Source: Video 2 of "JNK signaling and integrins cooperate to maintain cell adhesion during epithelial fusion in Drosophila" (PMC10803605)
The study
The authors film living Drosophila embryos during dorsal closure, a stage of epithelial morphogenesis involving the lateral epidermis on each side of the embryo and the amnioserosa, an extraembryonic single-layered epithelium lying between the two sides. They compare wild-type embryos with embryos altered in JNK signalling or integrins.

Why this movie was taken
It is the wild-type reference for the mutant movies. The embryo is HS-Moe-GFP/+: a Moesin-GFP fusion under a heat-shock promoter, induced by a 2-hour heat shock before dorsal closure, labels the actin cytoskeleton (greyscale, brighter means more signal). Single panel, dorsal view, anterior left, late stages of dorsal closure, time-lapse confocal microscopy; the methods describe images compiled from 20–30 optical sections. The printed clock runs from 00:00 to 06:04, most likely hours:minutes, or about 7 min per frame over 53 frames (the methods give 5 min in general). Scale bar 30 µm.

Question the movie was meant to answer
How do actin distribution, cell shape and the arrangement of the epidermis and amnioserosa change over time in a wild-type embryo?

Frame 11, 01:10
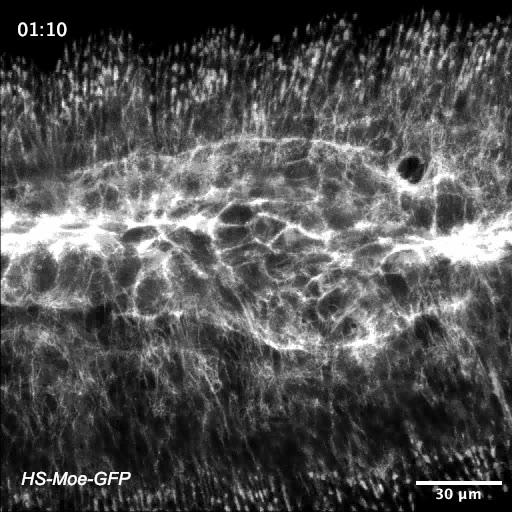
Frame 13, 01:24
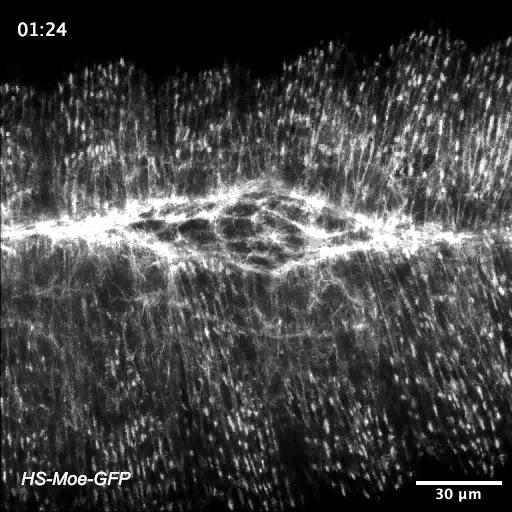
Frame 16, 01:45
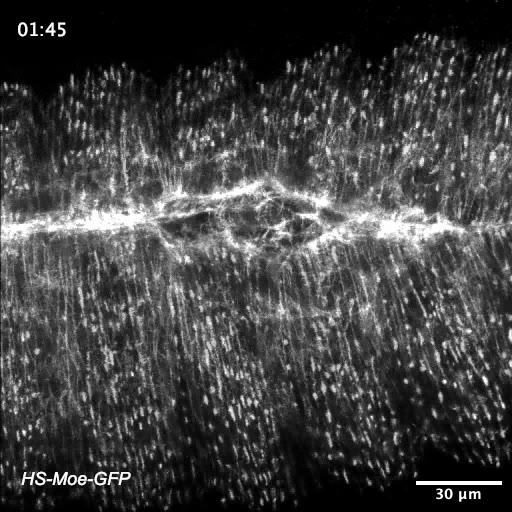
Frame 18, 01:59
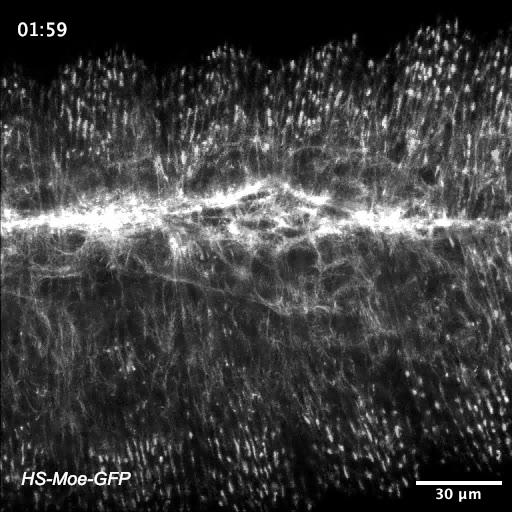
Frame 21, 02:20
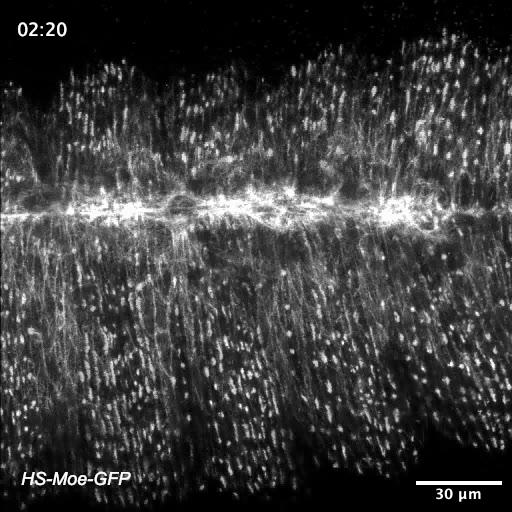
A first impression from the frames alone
The anterior fan is prefigured by an actin-rich leading-edge node before the flanks meet there. Seen: the fan at 02:13 does not arise from nothing. A bright Moesin-GFP cluster sits on one leading edge at almost the same axial level at 01:17-01:38, is a tight bundle of epidermal borders at 01:52-01:59, and becomes the apex of the fan at 02:13-02:55, drifting only a few µm along the axis. Straight strands also gather on the opposite edge at about the same level by 01:31-01:45, while amnioserosa still separates the edges. Inference: each flank may carry its own constricted group of leading-edge cells at a segment border, already in register before contact, rather than the fan being created by contact or zippering. Amnioserosa adhesion or the advancing canthus could also pinch the edge there.

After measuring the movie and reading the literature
Cell borders bunch before skin edges meet
In one closing fly embryo, skin cell borders on one of the two sides already lean together at one place near a groove in the body outline before that place meets the other side; what causes it was not tested.

The reader proposed that the anterior fan of cell borders is foreshadowed by an actin-rich node on the edge while amnioserosa still separates the flanks, chiefly on the lower side. Part of this holds, for one site in one embryo, and not mainly where the reader put it.

The tests against it come first. On the lower flank, border convergence before contact never reaches the 95th percentile of the edge (0 of 5 frames) and its size depends on where the edge is drawn. On the upper flank only 1 of 3 outline notches shows it, and allowing for a search around the notch the best probability is 0.10. I first took the hep1 mutant, whose free edge meets no partner, as support; a shift test shows its convergence sites do not match its notches (P=0.36-0.82). No other opened movie repeats the finding (0 of 4).

What is seen: at 01:24 the lower edge has a bright oblique step ending in a corner at x~172; a bundle of borders is there at 01:52-01:59 and the fan apex from 02:13, within about 6 um along the axis. It is up to 1.6 times the median edge brightness, but never the brightest place, and faint in shallow frame 16. The patch at 01:10 is a different object beside amnioserosa, and focus is deep before 01:24. Opposite, upper-flank borders converge by 33 degrees with a 21 um gap. That value is stable to redrawing, is in the top 2% in frames 13, 16 and 17, and does not increase as the gap closes. Earlier frames give +10, -22 and -5 degrees.

The cause is untested. The site lies just posterior to a notch in a series about 37 um apart, probably a segment groove. Constriction within the flank fits the early, steady upper value. The advancing canthus fits the fact that only the notch next to it is affected and that the lower bundle sharpens on its arrival; amnioserosa strands end at the corner. I cannot decide between them.

The source paper notes 'segmental iteration of epithelial fusion' and its Figure S1 shows these stages unmarked. S1's ages span 1.5 h and disagree with the movie clock, so no lead time in minutes is claimed. PMC6469929 already reports equalisation of segment widths well before fusion, and PMC2882433 special groove cells at the edge. What remains is a modest picture of border convergence before contact. A junction marker with engrailed, in several embryos, would settle it.

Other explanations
1) Advancing anterior canthus pinches the edge (about 30%). For: only the notch next to the anterior canthus shows it, the others do not; the lower bundle sharpens at f17-20 as the canthus arrives (by eye x~130 in f13, ~155 in f16, site reached f18-19). Against: upper convergence is already 33 deg at f13, canthus about 40 px (14 um) away, and does not rise. 2) Amnioserosa attachment pulls a corner (about 15%). For: bright oblique amnioserosa/edge strands end at the lower node, f12-16. Against: it does not by itself explain the upper flank, but that was not tested. 3) Chance or focus change (about 15%). For: search-window P=0.10-0.45; brightness falls to 1.11x in shallow f16. Against: same site and sign in f13, 16, 17, 20, 22 at different depths, though these frames are not independent.

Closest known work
Nearest: PMC6469929 (opened by passages): width and cell number of segment compartments on the two flanks are equalised well before fusion, posterior compartments are narrower, residual mismatch corrected by front width at fusion. Same: within-flank change before contact, alignment of segment borders. Differs: passages read mention no converging lateral-border bundle or actin node. PMC2882433 (opened by passages): Enabled-rich groove cells meet the edge at each segment border; mixer and intercalating cells rearrange there; groove identity persists in JNKK mutants but mixing is lost. PMC5344535 (opened by passages): some edge genes peak at the segment border. Left as new: only the appearance of border convergence on one flank at one site before contact. Ducuing and Vincent 2016 on segmental-groove stress is known only from citations.

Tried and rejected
Hep1 free edge as proof of contact-free, segmental convergence: looked good by eye, rejected by the shift test. First f1/f3 upper values: edge misplaced, redone. Structure-tensor slope near the edge: edge-parallel actin and angle wrap. Strand density as cell width: node 0.44-1.33 per 10 px, elsewhere 0.69-0.95 on the lower side, no consistent narrowing. Correlation tracking: not unique. Node before about 01:24: not assignable.

